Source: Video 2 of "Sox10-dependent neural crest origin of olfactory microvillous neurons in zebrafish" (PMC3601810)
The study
The authors use live confocal imaging, photoconversion fate mapping, laser ablation and morpholino knockdown in zebrafish embryos to ask which embryonic cell populations contribute to the olfactory epithelium, the tissue that holds the olfactory sensory neurons.

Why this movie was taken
It is a higher magnification view of the right olfactory epithelium, taken from a two-colour movie of a live, anaesthetised Sox10:eGFP; Ngn1:nRFP embryo, so that individual cells can be followed. Only the Sox10:eGFP channel (green) is shown. This transgene marks neural crest cells, but is not entirely specific to them, and the stable eGFP can persist after the gene is turned down. No experimental perturbation is described for this embryo. Single panel; confocal time-lapse, registered in Imaris, one frame every 20 min, from about 26.5 to about 33 hours post-fertilization. The printed clock runs from 0 to 6 h 40 min. Scale bar 15 µm. The orientation of the view is not stated.

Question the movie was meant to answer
How do Sox10:eGFP cells in and around the developing olfactory epithelium behave over these hours, in position, shape and brightness?

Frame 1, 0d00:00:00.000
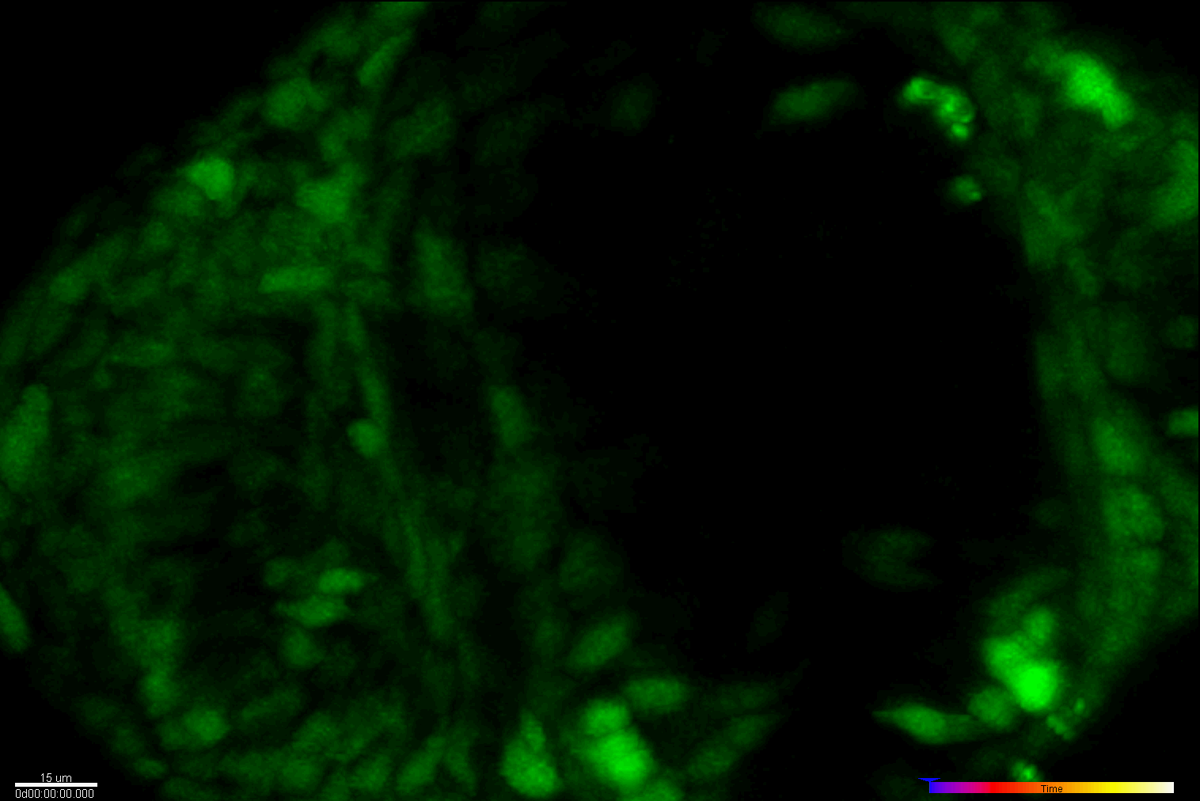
The olfactory epithelium is being built here from a placode, a thickening of head ectoderm that produces sensory neurons whose axons run to the forebrain. Cranial neural crest cells, which migrate in between brain, eye and surface ectoderm, already surround the placode by the end of the first day (PMC3608243). The movie asks whether Sox10:eGFP cells remain in this surround or enter the epithelium and change shape and brightness there. Because eGFP is stable and the transgene not fully crest-specific, brightness reports recent or past promoter activity, not proof of origin.

At about 26.5 hpf, the olfactory epithelium is the rounded, darker, eGFP-poor territory: in the two-colour companion movie of this embryo, Ngn1:nRFP nuclei fill it. The dim, densely packed Sox10:eGFP cells that ring it are its surround, probably mostly crest, and thin, stretched cells cross its brain-facing side. A small group of modestly labelled cells already lies within the epithelium. The large, nearly unlabelled territory beside it is probably forebrain, with Sox10:eGFP cells along its edges. The brightest cells sit in compact clusters there; near one, a tapered cell has a polarized shape suggestive of migration. Movement cannot be judged yet, and the labelled cells already inside may have entered earlier or switched on the transgene locally.

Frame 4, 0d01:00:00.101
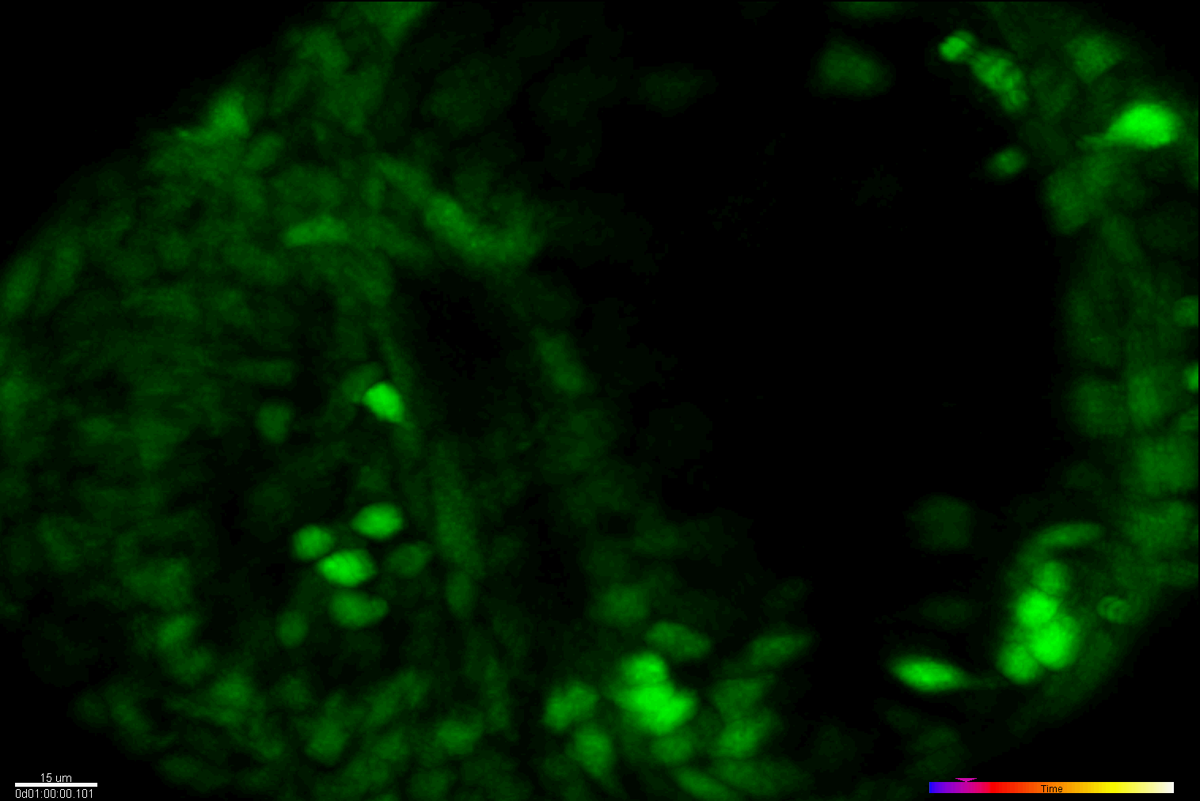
A small group of cells inside the olfactory epithelium is accumulating Sox10:eGFP, while the dim cells of the surround do not brighten. Over the hour, four or five cells in the epithelium's interior become plumper and more distinct, the brighter ones roughly doubling in signal, and they keep roughly the same arrangement. A rounded cell beside the stretched cells on the brain-facing side, about 30 µm from the group, also doubles in brightness. Because these cells were already present and dim, this points to rising reporter expression in place rather than bright cells arriving from outside. It does not settle their origin, since they may have entered before filming. A change in imaging depth could contribute, but the gradual rise in several cells against a steady surround makes that less likely as the whole explanation.

At the edge of the presumed forebrain, the tapered cell also brightens and draws a few micrometres away from the neighbouring cluster, keeping a thin process toward it. That fits a short excursion, though whether this cell is crest is not shown. The whole tissue shifts together as well, probably through head growth or residual drift, so position must be judged against neighbours.

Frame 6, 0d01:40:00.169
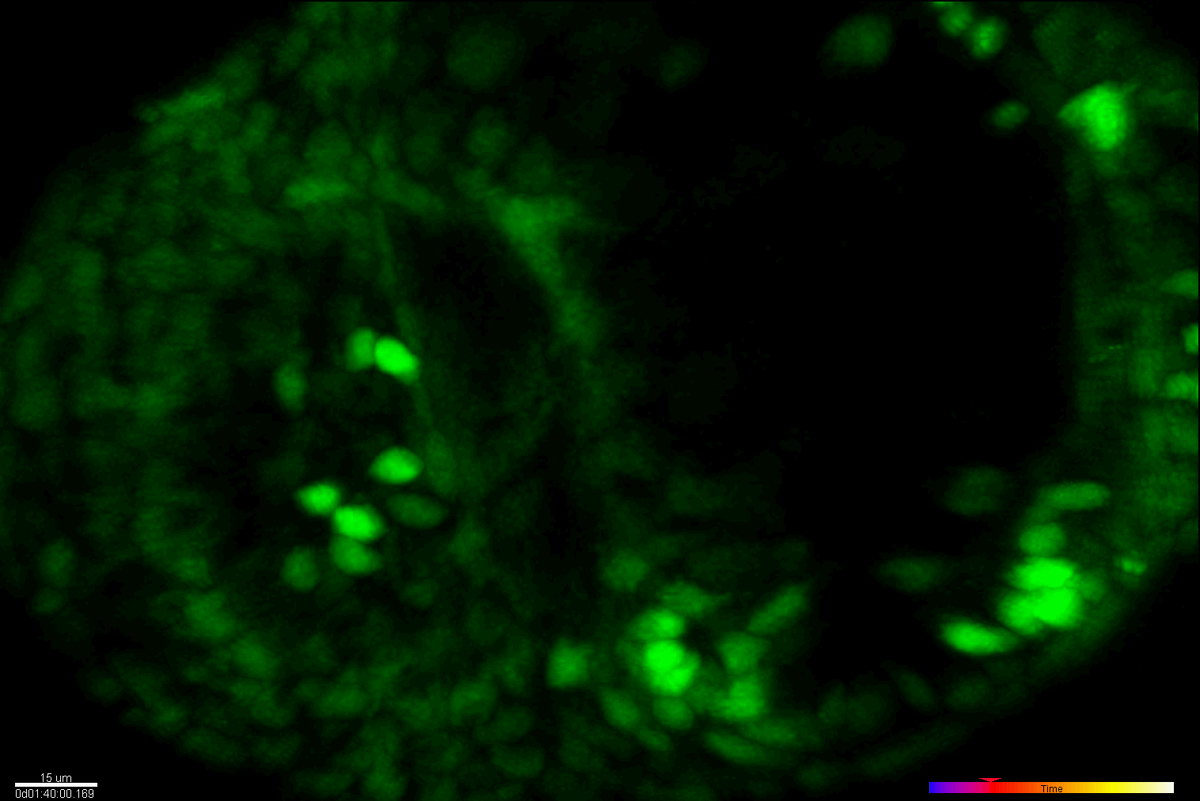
Inside the olfactory epithelium, Sox10:eGFP is now rising in another cell. The once-dim neighbour of the bright cell beside the stretched cells brightens clearly, mostly in the last 20 minutes, while keeping its place. This strengthens the case for reporter accumulation in resident cells, perhaps linked to early differentiation, though a change in imaging depth could add to it. The central group keeps its arrangement and travels with the surrounding tissue, so its displacement is not evidence of migration.

The surrounding cells are more mobile. A bright cell beside the presumed forebrain, which had a process pointing toward that territory, first shifts about 10 µm in that direction and then spreads into an angular shape, as expected of protrusion-led crest movement. The tapered cell noted earlier has reversed: it moves back against its cluster, so its separation was an excursion, not a departure. Between epithelium and brain, labelled cells also stretch along the dark gap, probably crawling over its surface.

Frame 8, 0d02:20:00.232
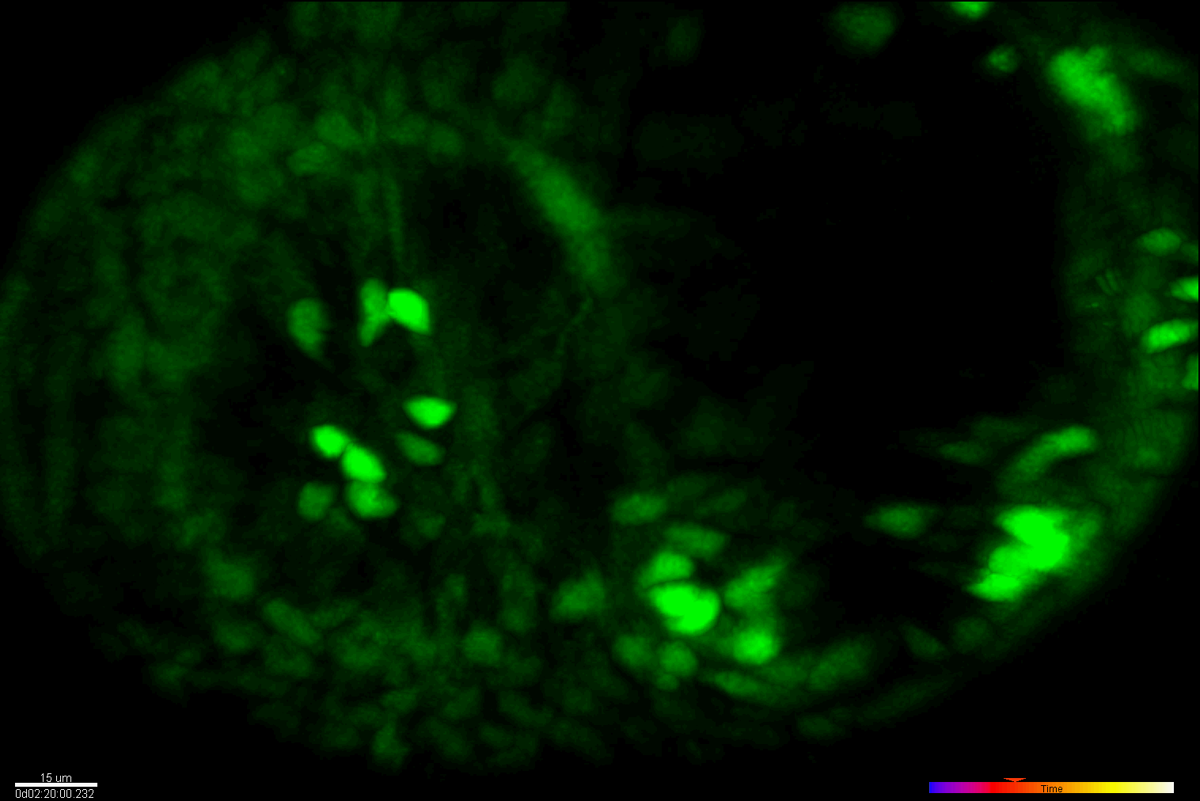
Sox10:eGFP cells inside the olfactory epithelium now change shape more than place. The neighbour of the bright cell beside the stretched cells goes from a short oval to a narrow, forked body about 10 µm long, and an isolated dim cell on the side away from the brain grows plumper, brighter and tapered at one end. Developing neurons elongate this way as they extend toward the epithelial surface, so early differentiation is plausible, though no marker here shows it. The central group rides with the tissue, but one bright cell slides about 4 µm past its dimmer companion toward the brain-facing side, so some local rearrangement does occur.

A thin labelled strand becomes visible in the gap between epithelium and presumed forebrain, either an axon or a stretched crest process. Around the forebrain, the tapered cell is now packed into its cluster, confirming its return. The angular bright cell lengthens along the tissue border, probably following that surface. Near the far cluster, one dim rounded cell gives way to two adjacent bodies, then two slender ones, suggesting division, although overlapping cells separating could look the same.

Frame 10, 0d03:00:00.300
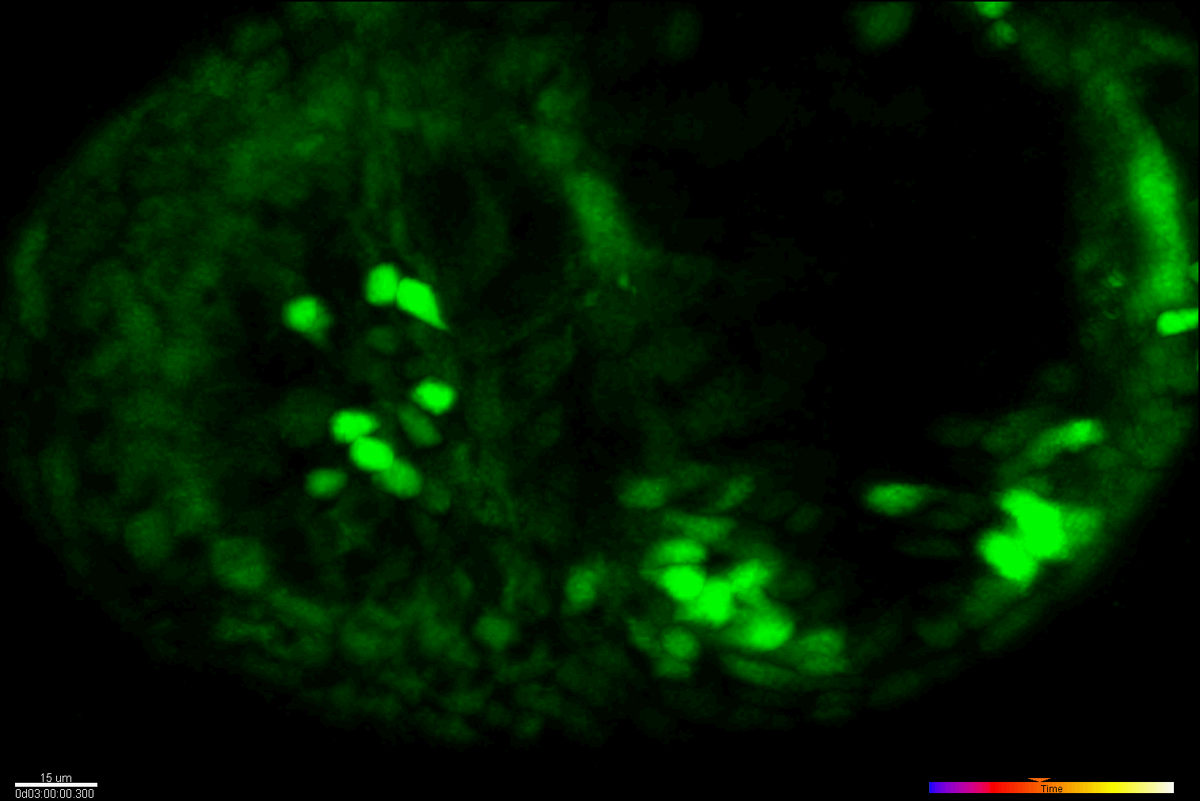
Sox10:eGFP keeps accumulating in cells already inside the olfactory epithelium, and their shapes prove changeable. The forked cell retracts its limbs, rounds up and brightens strongly over 40 minutes. Its elongation was therefore transient, which weakens my earlier reading of it as early differentiation; rounding before division is possible, but no split is visible. Its bright companion instead draws to a point on the side facing the presumed forebrain. The thin strand in the gap runs from near this point to the brain border, so a nascent axon is possible, though no continuous link is resolved and a passing protrusion would look similar. The isolated cell away from the brain also becomes brighter and more compact. In the central group, cells slide a few micrometres past one another but stay in contact, so this is local rearrangement rather than dispersal.

Outside, the bright patch on the far edge of the forebrain territory extends roughly 20 µm along that border, through spreading or migration of labelled cells or the head turning slightly. In the cluster nearest the epithelium, one lobed bright body resolves into two, through either division or separation of overlapping cells.

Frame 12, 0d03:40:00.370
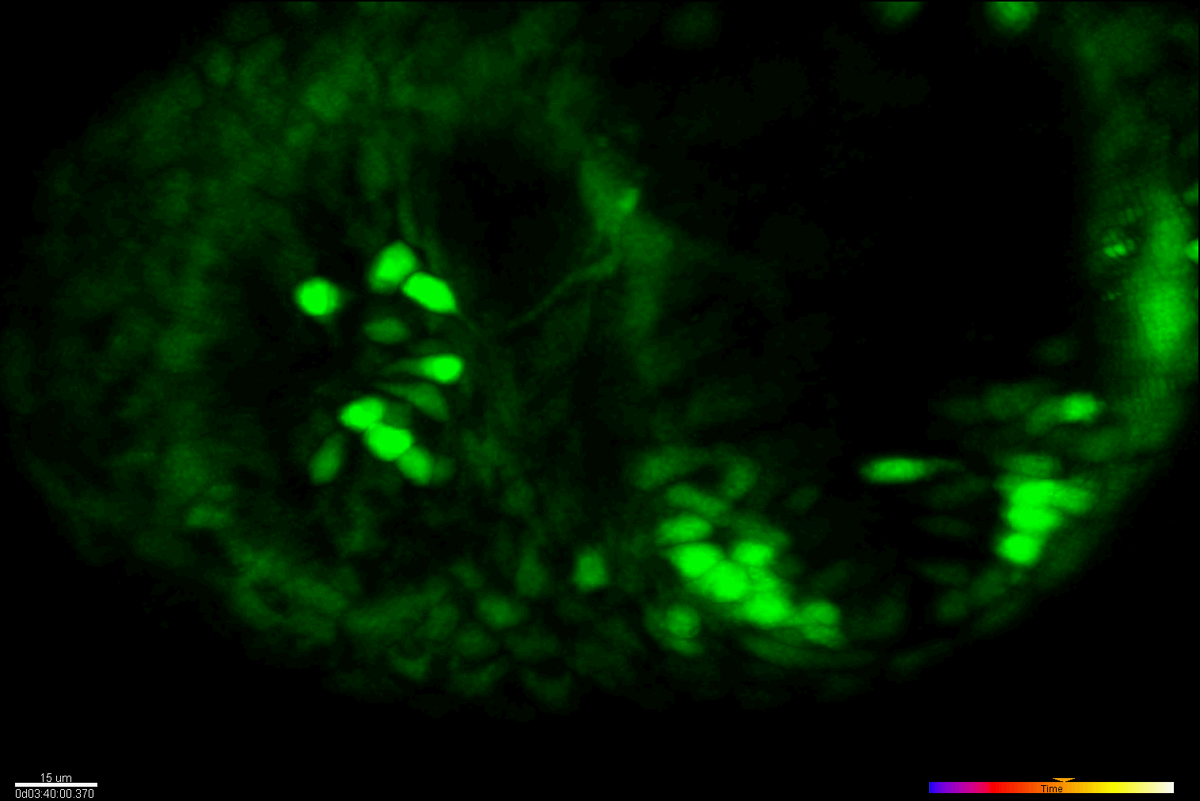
Several Sox10:eGFP cells inside the olfactory epithelium now take on a polarized teardrop shape. The bright cell that had slid toward the brain-facing side of the central group, compact until now, grows a tapered process over 40 minutes, mostly early on. Its dimmer neighbour tapers the same way, and a dim oval cell across the central group elongates too, so all three point roughly inward. The isolated cell away from the brain stays round with only a short tail. Developing olfactory neurons extend dendrites toward the apical surface like this, so neuronal differentiation regains support. It remains unproven, because the neuronal channel is not shown and the apical surface is not marked.

The once-forked cell enlarges without splitting, which argues against its rounding having been mitotic. Its pointed companion becomes blunter but carries a fine tail aimed at the strand across the gap, which has grown more distinct. This cell is therefore a candidate parent of an axon in the strand, though continuity is not resolved.

Outside, a separate cell in the forebrain territory facing the far cluster, faint at 1 h and brightening since, is now a spindle with a fine process toward that cluster. It stays about 25 µm from the cluster's brightest cells, indicating shape change rather than sustained migration. The angular cell remains broad at the other border.

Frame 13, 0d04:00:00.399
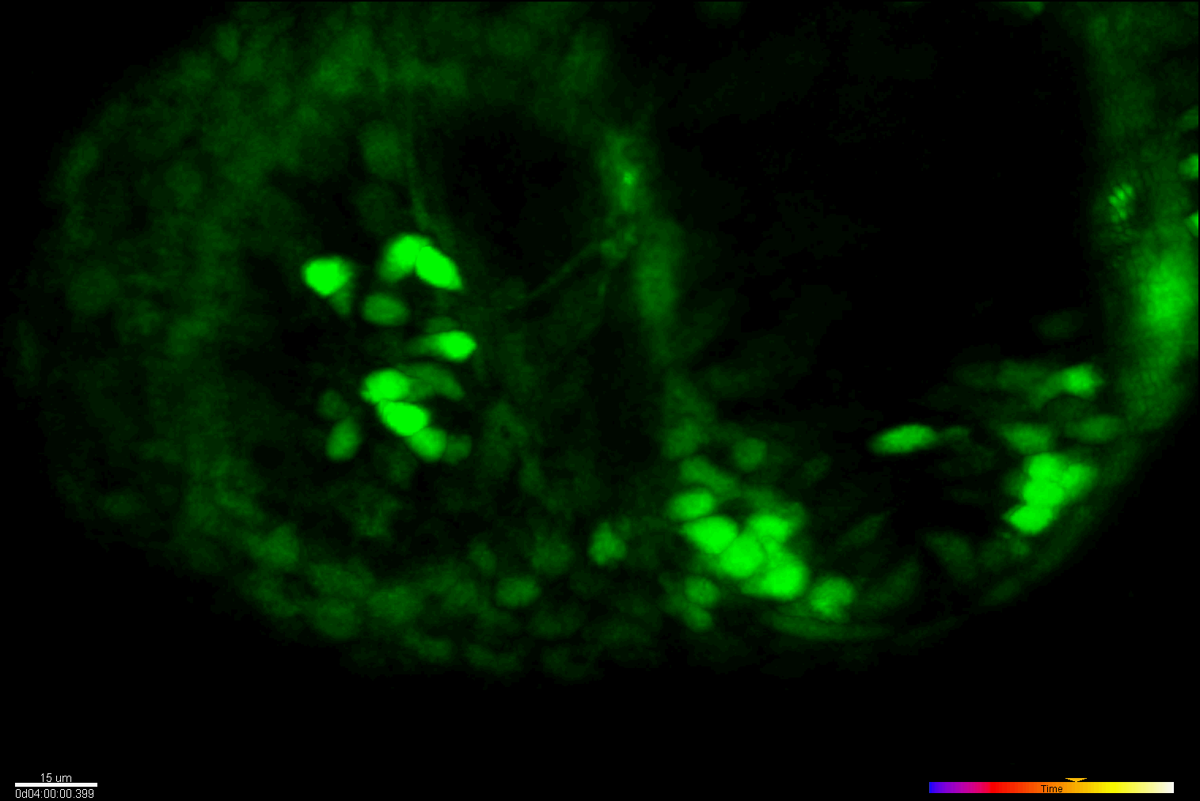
Sox10:eGFP cells inside the olfactory epithelium mostly hold their arrangement, drifting together by about 5 µm with the tissue while adjusting shape and contacts. The once-forked cell closes the gap to its pointed companion until their bodies touch or overlap. The teardrop cell's inward process shortens slightly but persists, which still fits a young olfactory neuron's dendrite. The isolated bright cell grows a dimmer lobe on the side facing the others, either a broad protrusion or a fainter cell behind it.

The companion cell's tip remains pointed toward the strand that crosses to the presumed forebrain, but no continuous link is resolved. The strand persists and appears to branch near the brain border, which could mean converging axons or stretched crest processes; the neuronal channel would be needed to decide.

Outside, the spindle cell keeps its fine process and stays in place beside the far cluster, so sustained migration is still not evident.

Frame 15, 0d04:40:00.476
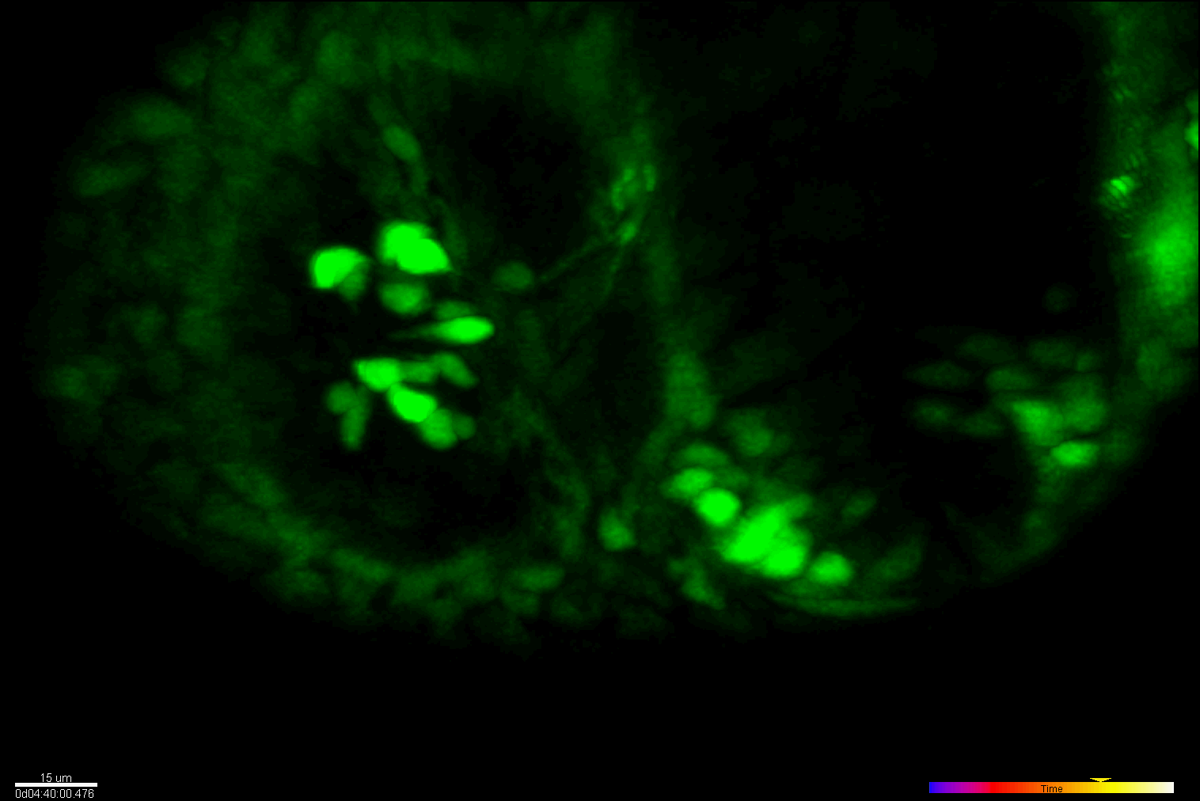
The Sox10:eGFP cells inside the olfactory epithelium become more elongated and stay grouped. The bright teardrop cell on the brain-facing side of the group sharpens its inward process and reaches about 14 µm in length, as expected of a young olfactory neuron sending a dendrite toward the apical surface. A once-rounded bright cell across from it also tapers, but its thin end points along the group's outer side rather than inward, so polarity is not yet shared by all. Neither the apical surface nor neuronal identity is marked.

The strand running to the brain border gains a candidate parent: a dim, rounded cell emerges at its epithelial end, faint at first and then distinct. This could be a neuron with its axon or a crest cell with a long process; continuity between the two is not resolved.

Around the presumed forebrain, the spindle cell and much of the far cluster dim within 20–40 minutes while other faint cells appear nearby. In the two-colour companion movie, the Ngn1:nRFP signal of the olfactory organ on that side shrinks as well. Loss of two reporters together, and the slow turnover of eGFP, point to that side of the head leaving the imaged depth rather than to promoter shutdown, so migration cannot be inferred there.

